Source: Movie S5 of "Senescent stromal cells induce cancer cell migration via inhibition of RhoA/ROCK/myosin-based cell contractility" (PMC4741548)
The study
The authors collect serum-free conditioned medium from human fibroblasts made senescent with bleomycin (Sen CM), put it on T47D human epithelial breast cancer cells, and test with drugs what microtubules, actin and the RhoA/ROCK/myosin II pathway do in the cells' shape and movement.

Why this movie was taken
It belongs to a set of single-cell movies, one per drug condition. Here a typical T47D cell is in Sen CM plus CN03, a Rho activator (1 µg/ml). The condition is inferred from the file order and is not printed in the frames; the neighbouring movie in the list is fresh medium plus CT04, a Rho inhibitor. Phase contrast, 10x objective, no fluorescent marker; a single panel cropped around one cell. One frame every 15 min for 36 h, with a clock in hours and minutes at top left. According to the methods, cells were exposed to the medium for 24 h before live imaging. No scale bar is given.

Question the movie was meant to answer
How do the shape and position of a T47D cell behave over 36 h in Sen CM when Rho is activated by the drug?

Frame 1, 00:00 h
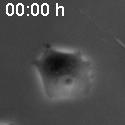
This T47D cell is an epithelial breast cancer cell living without neighbours in contact, so its outline reflects a balance between its own forces and its grip on the dish. Actin polymerisation pushes the edge outward, microtubules support extensions and guide traffic, and myosin II pulls the actin cortex inward against integrin adhesions. RhoA sets much of that pull: when GTP-bound it activates ROCK, which raises myosin light chain phosphorylation, while formins add actin filaments. CN03, inferred to be present here, is known to block GTP hydrolysis by Rho and so hold it active. The experiment asks whether forced Rho activity counters whatever shape and motility the senescent-fibroblast factors promote.

At time zero, after about 24 h in medium, the cell is attached, spread and compact. Straight or slightly inward-curved edges run between corners, as expected for a contractile margin held at a few adhesion sites, though phase contrast shows neither myosin nor adhesions. The dense, probably thick cell body lies off-centre beside a broad, thinner apron, hinting at asymmetry, but one frame cannot establish a direction of migration. A small dark body in the paler region may be a nucleolus or a vesicle. The cell has no long protrusions, only short pointed corners.

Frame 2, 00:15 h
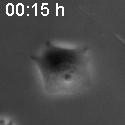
The cell holds its place and its compact, polygonal form over these 15 minutes. Its apparent displacement is stage drift, since a scratch-like mark on the dish and the neighbouring cell shift by about the same amount, so this is not migration.

The margin does remodel slightly. On the side beside the thin apron, the uneven border becomes smoother and straighter, and a small dark point now marks the corner nearest the cell body. The point on the opposite side also looks a little sharper. The cell probably is pulling its cortex taut between adhesions, or a small ruffle has flattened there; high Rho–ROCK–myosin II activity would favour the first, but a slight focus change could exaggerate the difference.

The dense cell body and the small dark body keep their positions relative to the margin, so the off-centre layout has persisted without producing net movement so far. One interval cannot show whether Rho activation is restraining the cell.

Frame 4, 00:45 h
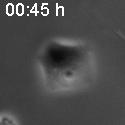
The cell draws in its pointed corners while its body stays put, so the outline becomes a little rounder. The tip beside the dense cell body is already fading at 00:30 and is only a faint stub by 00:45. The neighbouring corner still carries a short dark spike at 00:30 and loses it by 00:45. These points therefore look like short-lived attachments rather than growing protrusions. Cortical tension probably pulled the tips in as their adhesions weakened, which fits high Rho–ROCK–myosin II activity. Ordinary adhesion turnover would look the same, and the softer focus at 00:45 may hide a thin remnant.

The small dark body and the dense cell body shift by about as much as the dish mark, so the cell has not migrated measurably. The broad apron persists without extending into a clear leading lamella. The cell is remodelling its edge locally, but without an untreated cell here this stillness cannot be credited to CN03.

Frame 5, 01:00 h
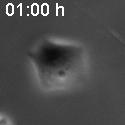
The cell keeps its place and regains a more angular outline, so the softening of its corners at 00:45 did not lead to sustained rounding. The corner beside the dense cell body again ends in a short dark point, and the margins on either side of it run fairly straight toward it. This suggests that the cell kept or quickly re-formed an adhesion there, with actomyosin tension probably drawing the edge taut between anchored corners. The earlier reading of this tip as a retracting attachment now looks less secure: internal detail is also crisper in this frame, so softer focus may have hidden part of it.

The dense body, small dark body and opposite margin all shift about as far as the dish mark and neighbouring cell, so the cell shows no clear migration. The broad apron has not advanced. Active Rho could sustain such a contractile, anchored shape, but ordinary adhesion turnover in a resting cell could too.

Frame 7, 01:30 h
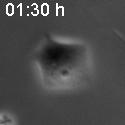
The cell shifts which corner it sharpens while staying in place. The corner beside the dense body still ends in a dark point at 01:15, then blunts by 01:30. Meanwhile, the neighbouring corner, which had lost its spike by 00:45, puts out a short dark one again between 01:15 and 01:30. The opposite changes at two corners in the same frame are hard to blame on focus alone, which makes real, short-lived tip turnover more likely than I allowed at 01:00.

Probably the cell releases or weakens one adhesion while actin assembly renews another, with cortical tension keeping the edge between them fairly straight. Spikes returning at the same corners suggest preferred anchoring sites, though adhesions are not visible here.

The small dark body, the dense body and the far margin move with the dish mark to within measurement error, so the cell makes no clear net migration. The apron does not advance either: this edge activity is not yet organised into a sustained leading protrusion. That fits strong Rho-driven contractility without proving it.

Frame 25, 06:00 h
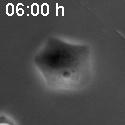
The cell stays nearly in place for another four and a half hours but widens and steadies its corners, becoming a clearer pentagon. The spike present at 01:30 lasts to 01:45, is gone at 02:15, returns at 02:30 and is lost again by 03:00. From about 03:15 a broader pointed corner fills in at that site, with thinner cytoplasm between its tip and the dense body, and it lasts to 06:00. The corner at the other end of the bright margin sharpens as well, and the edge between the two bows inward. The corner beside the dense body still varies, with a brief spike at 02:15, a blunt outline at 03:00, another spike at 04:00 and a point again by 06:00.

Repeated probing at one site probably found a lasting adhesion, actin assembly then widened the spike's base onto it, and cortical tension bent the free edge between anchors. This supports the preferred-site idea and fits active Rho, without proving it.

Relative to the dish mark, the cell body shifts toward the dense-body corner by only about 5% of its width, too little to call migration. The neighbouring cell changes its own outline around 04:30, so it no longer serves as a drift reference.

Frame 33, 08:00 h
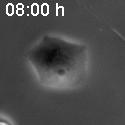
The cell stays anchored and pentagonal, but the actin edge beside the dense body becomes more active. The margin between that corner and the next, fairly smooth at 06:15, turns irregular with a small notch by 06:45. The corner is blunt and ragged at 07:45, then ends in a faint, thin point at 08:00. This is probably small-scale ruffling or tip probing against a tense cortex, with new adhesions tested between retractions. One frame cannot show whether the last point will hold.

The inward-bowed edge between the two opposite corners straightens somewhat by 08:00. Local tension may have eased, or the cytoplasm behind it may have spread.

The dense body and small dark body move roughly with the dish mark, so there is still no clear migration. Persistent anchoring with brief edge activity fits active Rho, but also a resting cell.

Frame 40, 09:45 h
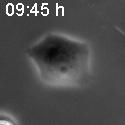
The cell turns a tentative tip into a firmer corner, then begins to push out from its apron, the thin side that had been quiet until now. Beside the dense body, the faint point of 08:00 becomes a distinct dark-tipped spike at 08:15 and shortens by 08:30. By 09:00 darker cytoplasm fills a broad, pointed corner there, which persists, slightly blunter, at 09:45. This resembles the earlier spike-then-fill sequence: actin probably extends a tip, adhesion holds it, and the cell body spreads in behind.

At the apron corner diagonally across from it, a small dark spot appears at 09:15, spreads into a faint patch by 09:30, and by 09:45 the bright margin is interrupted by flat, grey material reaching outward. This is probably a thin lamellipodium or ruffle; weaker local tension or Rac-driven actin assembly could both produce it, and neither is visible here.

The dense and small dark bodies still track the dish mark, so the protrusion has not yet moved the cell.

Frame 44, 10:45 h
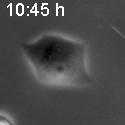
The cell converts its apron protrusion into a narrow anchored corner instead of a leading edge, so the possible lamellipodium of 09:45 did not develop into a sustained, broad one. By 10:00 the flat material has given way to a short, dark, curved spike. The spike largely withdraws by 10:15, a dark spot returns at the corner at 10:30, and a filled triangular point stands there at 10:45.

The diagonally opposite corner, beside the dense body, also remodels: its tip shifts along the margin toward the neighbouring corner, shows a dark stub at 10:15, blunts, then sharpens as dark cytoplasm fills it by 10:45. Probably actin assembly tests new adhesions at both ends, while cortical tension gathers the edges into points and bows the margin inward beside the dense-body tip.

The small dark body keeps pace with the dish mark, so the cell makes no clear net migration. Opposed anchors may balance each other's pull. This fits active Rho, but cannot isolate its effect.

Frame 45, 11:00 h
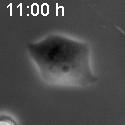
The cell keeps both opposed corners for another 15 minutes and sharpens the one at the apron, so that protrusion now looks more like a held attachment than the brief spike of 10:00. The apron tip is a little longer and narrower, and a concave bright border flanks it on the body side. Actin assembly has probably extended the tip while cortical tension draws in the margin beside it, although its adhesion is not visible. Diagonally opposite, beside the dense body, the corner stays filled with dark cytoplasm, while its fine point becomes slightly blunter.

The cell body and small dark body shift together, perhaps slightly farther than the dish mark toward the apron-tip side. The difference is too small to call migration at this resolution. Opposing anchors remain a plausible reason for the cell staying put, and Rho-driven contractility would fit, but the frames do not measure the balance of forces.

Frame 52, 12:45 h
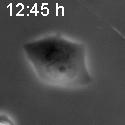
The cell keeps its two opposed corners but relaxes the outline at both, so the apron tip did not keep growing after 11:00. Its fine point has already shortened by 11:15. A short dark wedge stays in the same corner through 12:45, which suggests that the cell withdrew the tip while probably keeping adhesion nearer its base.

Diagonally opposite, the corner beside the dense body stays pointed and filled. The margin next to it remains bowed inward until 12:15, turns uneven at 12:30 and is nearly straight by 12:45. Cytoplasm has probably spread into the hollow, through local actin assembly or an easing of cortical pull; outline alone cannot separate these. A small new gap in the bright halo farther along may be a ruffle, but it is seen only once.

The small dark body still moves with the dish mark to within measurement error, so the slight shift toward the apron tip suspected at 11:00 has not built into migration. Anchored corners with turnover at their tips fit active Rho, without proving it.

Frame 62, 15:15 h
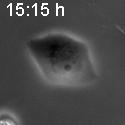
The cell keeps both opposed anchors while redistributing its edges, so its pentagon becomes a slanted, nearly four-sided shape. The apron wedge of 12:45 narrows, and its tip ends up farther out than dish drift explains, as a fine point at 15:15. The margin from that tip to its neighbouring corner loses most of its inward bow, while the rounded apron corner on the cell's other flank draws slightly inward. Actin assembly has probably extended the anchored tip and filled the edge beside it, with cortical contraction pulling in the less secured flank.

The dense-body corner stays pointed, and its adjoining margin bows in again near the tip by 15:15, so the straightening at 12:45 did not last. The halo gap I noted then is closed by 13:15, weakening the idea of a sustained ruffle.

Inside, the small dark body moves toward the apron-tip side by about 5% of the cell's width, while the dense body stays close to its place on the dish. Cytoplasm or an organelle probably shifts internally as the outline lengthens toward that tip; the cell as a whole has reshaped without clear migration. Strong contractility between lasting anchors, as active Rho would promote, remains plausible but untested.

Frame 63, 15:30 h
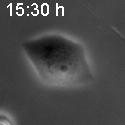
The cell holds its four-sided shape and both opposed anchors for another 15 minutes, with a small change at the dense-body corner. That corner narrows to a sharper point and reaches slightly farther out than dish drift explains, while the margin beside it loses the slight inward bow of 15:15. Actin assembly probably nudged the tip outward, and cytoplasm filled in behind it, as in the earlier spike-then-fill episodes. The bow there has now come and gone repeatedly, so it seems to follow a changing local balance between spreading and cortical pull rather than a fixed contractile arc.

The apron tip stays pointed but its fine end is less distinct. Small dark granules stand out more clearly between the dense body and the apron, possibly vesicles, though a focus change could reveal them.

The small dark body tracks the dish mark, so the cell still makes no clear migration. The anchored form remains compatible with active Rho, without testing it.

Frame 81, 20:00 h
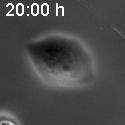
The cell stops pulling the flank between its apron tip and the neighbouring corner into a straight edge, and spreads there instead. That margin begins to bulge by 16:15, and by about 17:45 the corner has merged into a smooth, outward-curved arc, which lasts to 20:00. The cell has lost its four-sided form and become almond-like, still pointed at the dense-body end. Cytoplasm probably filled in behind new actin assembly, or that corner's adhesion weakened as local cortical tension eased; the outline cannot separate these.

The dense-body corner stays in place, though its tip ends slightly farther back than dish drift explains, and its adjoining margin bows inward again from about 18:30. This anchor therefore still seems to be under tension. The apron tip persists but looks blunter.

The small dark body departs only slightly from the dish mark's motion, so spreading on one flank has not become migration. Contractility may vary locally even if Rho is activated throughout the cell.

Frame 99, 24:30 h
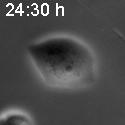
The cell goes on rounding its spread flank while keeping the dense-body end pinned, and so turns from an almond into a teardrop. Until about 22:15 that flank still has a slight shoulder and a fairly straight stretch toward the apron tip. By 23:45 it forms one even curve, and the apron tip has blunted into it. The apron adhesion has probably weakened, letting cortical tension smooth the edge while cytoplasm fills the shoulder; general tension favours such a curve wherever anchors are lost. The opposed-anchor arrangement is therefore becoming one-sided.

The dense-body corner stays pointed, its adjoining margin still bowed slightly inward, and the apron's other corner looks a little crisper from about 23:00, suggesting that both remain attached. The small dark body ends only slightly farther toward the apron than dish drift explains, so losing one anchor has not released the cell into migration. This fits active Rho, without testing it.

The neighbouring cell moves or spreads closer between 23:45 and 24:30, but makes no contact.

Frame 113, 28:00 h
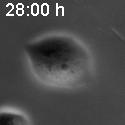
The cell gives up the apron corner that had looked newly crisp, so the attachment I inferred there at 24:30 did not last. The corner is still distinct at 25:00, softens by 25:45 and has merged into a smooth, outward-curved flank by about 26:15, where it stays. The straight edge from the dense-body corner now bulges instead. Cytoplasm probably spread behind local actin assembly, or cortical tension rounded the edge after an adhesion weakened; the outward bulge suggests more than simple retraction.

The dense-body corner stays pointed. Diagonally opposite, the bright margin remains interrupted at the old apron tip, with faint, flat material there at 28:00. A thin remnant may still be attached, so calling the anchoring one-sided was probably too strong.

The small dark body and the far flank shift slightly beyond the dish mark, now toward the dense-body side. That reverses the earlier drift and is small relative to cell size, suggesting wobble about lasting anchors rather than directed migration. Active Rho remains compatible but untested.

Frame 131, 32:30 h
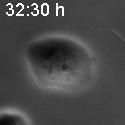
The cell shifts its anchoring again, blunting its longest-lasting corner while spreading at the apron. The dense-body corner is still pointed at 28:45, shortens by about 30:15, and is blunt from 31:00 on, pulled back farther than dish drift explains. Its adhesion has probably weakened or moved inward, letting cortical tension round the tip.

The apron corner lost by 26:15 returns before that corner gives way: a dark spot marks the site at 29:15, the flank above it straightens at 29:30, and the corner is angular by 29:45 and still there at 32:30. That loss was therefore temporary, which again favours reused anchoring sites, with tension pulling the edge straight between them.

At the old apron tip, the bright margin gives way to flat grey material from about 31:30, which reaches outward by 32:30, and a small dark point notches the halo farther along that flank. This is probably a low lamellipodium and a new tip, the latter seen only once. The cell's footprint grows by several per cent with it.

The small dark body still roughly tracks the dish mark, so retraction at one end and spreading at the other have not yet become migration. Active Rho fits the blunting, but local protrusion evidently continues.

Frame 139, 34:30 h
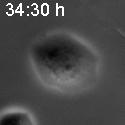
The cell makes a new corner on its formerly smooth flank, between the blunted dense-body end and the apron-side tip of 32:30. A dark notch crosses the halo there at 33:30. By 33:45 the margin peaks at that spot, and it stays angular through 34:15, with a straighter edge running to the apron side. Actin probably extended a tip that found adhesion, and cortical tension then straightened the margin between anchors. At 34:30 the peak is softer and the halo breaks up closer to the dense-body end, perhaps as a ruffle, seen only once.

The 32:30 dark point fades but leaves an angle, so that site may still be held. The returned apron corner rounds again. Beside it, flat grey material occupies more of the margin, suggesting that the low lamellipodium spreads sideways more than outward.

The small dark body lags slightly behind dish drift while the outer margins largely follow it, suggesting internal rearrangement rather than migration. The cell swaps anchors without travelling, which fits active Rho without testing it.

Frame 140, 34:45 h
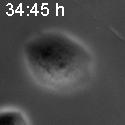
The cell holds its place and its rounded, weakly angular shape for another 15 minutes. The dense body, small dark body and both ends shift with the dish mark and the neighbouring cell, so this relatively large displacement is stage drift, and the slight internal lag I suggested at 34:30 has not grown.

The break in the halo near the blunted dense-body end persists, now with a faint rim on its outer side. The edge there may be low and thin, as after a small ruffle, but it has not pushed outward. The new corner beside it stays softened into a curve, so its adhesion was probably weak or short-lived, and cortical tension has rounded the margin again.

Granules between the dense body and the apron stand out more sharply and are probably vesicles or other organelles. Because the apron margin looks softer at the same time, a focus change could explain this better than real redistribution. Nothing here newly tests the effect of Rho activation.

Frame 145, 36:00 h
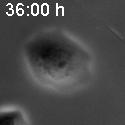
The cell ends the movie by flattening the flank next to its blunted dense-body end. From about 35:15 the bright halo there dims, and by 36:00 the faint rim runs along more of this margin, with a wider grey zone between it and the dark cytoplasm. The low edge noted at 34:45 therefore lasted and broadened, making a thin lamella likelier than a passing ruffle. Actin assembly probably supports it, perhaps as local cortical tension eases.

The halo now breaks sharply where the new corner had softened, with a straight edge beyond it, so I probably dismissed that attachment too early. The small dark body looks more elongated than it did for most of the movie, as if a granule now lies against it; clustering vesicles would do this, but focus could contribute.

The cell body shows no clear migration relative to the dish mark. Over 36 h this cell has stayed compact and nearly stationary, reworking its anchors without long extensions, while its footprint has grown by roughly a quarter. That fits sustained Rho activity, but only comparison with cells lacking CN03 could attribute it to the drug.

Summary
This isolated T47D cell holds its shape by balancing actin-driven spreading against actomyosin pull on a few adhesions. Active RhoA is known to strengthen that pull through ROCK and myosin II, and CN03, inferred here, keeps Rho active. No marker shows these molecules, so the mechanisms are inferred from the outline.

For the first hours the cell is a compact polygon whose corners sprout and lose short spikes. By 06:00 it is a clear pentagon with an inward-bowed edge, as expected for tension between anchors. From 09:45 to 15:30 it builds two opposed corners, one beside the dense body and one in the apron, and becomes nearly four-sided. From 16:15 one flank bulges, and by 24:30 the cell is a teardrop pinned mainly at the dense-body corner. That corner blunts by 31:00. Low edges then spread at the apron (from 31:30) and near the dense body (34:45–36:00), leaving a broad, rounded cell. It neither divides nor clearly migrates.

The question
The movie answers the descriptive question clearly for one cell: it stays compact, grows no long extensions and makes no clear net migration. Measured against the dish mark, the dense body never strays beyond about a tenth of the cell's width and ends within that range of its start. The shape is not frozen: it passes from polygon (06:00, 12:45) to teardrop (24:30) to rounded (36:00), with local protrusion throughout.

The causal question needs the companion movies, whose conditions are also assigned by file order. There, one cell in Sen CM alone carries a long thin process and travels more than its own length, while one in fresh medium stays round and still. The CN03 cell lacks the Sen CM cell's long process and travel, but it is more angular and more widely spread than the fresh-medium cell. This fits Rho opposing elongation and movement. In HeLa cells, a RhoA-selective activating toxin likewise strengthens adhesion and slows migration of attached cells (PMC3398657). One cell per condition, with Rho activity unmeasured, cannot prove the effect.

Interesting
1. The cell changes from inward-bowed edges (06:00, 12:45) to outward-curved ones (24:30, 36:00), and its outlined area grows by about a tenth by 24 h and a quarter by 36 h. Cortical tension may fall, anchors may be lost, or the cell may grow or flatten. The shape change is quite certain; the exact enlargement is less so, because the halo blurs the edge. Traction force microscopy with a RhoA sensor could separate these.

2. Distinct dark granules between the dense body and the apron increase modestly, from about five early on to eight or nine at the end, although the last frames are no sharper overall. They could be lysosomes, autophagosomes or lipid droplets, perhaps from prolonged serum-free culture. I am moderately sure, as small granules are near the resolution limit. LysoTracker, LC3 and BODIPY labelling would test this.

3. The dense body stays on the same side for 36 h without migration, while the small dark body first slides sideways from it (08:00–15:30) and later draws closer, by under a tenth of the cell's width each time. The fixed asymmetry might show polarity uncoupled from movement, but the round fresh-medium cell has a similar dark-to-pale gradient, so cell thickness or uneven phase optics could produce it. The internal movement is the firmer observation. Nuclear, centrosome and paxillin imaging would show whether the cell is truly polarised.

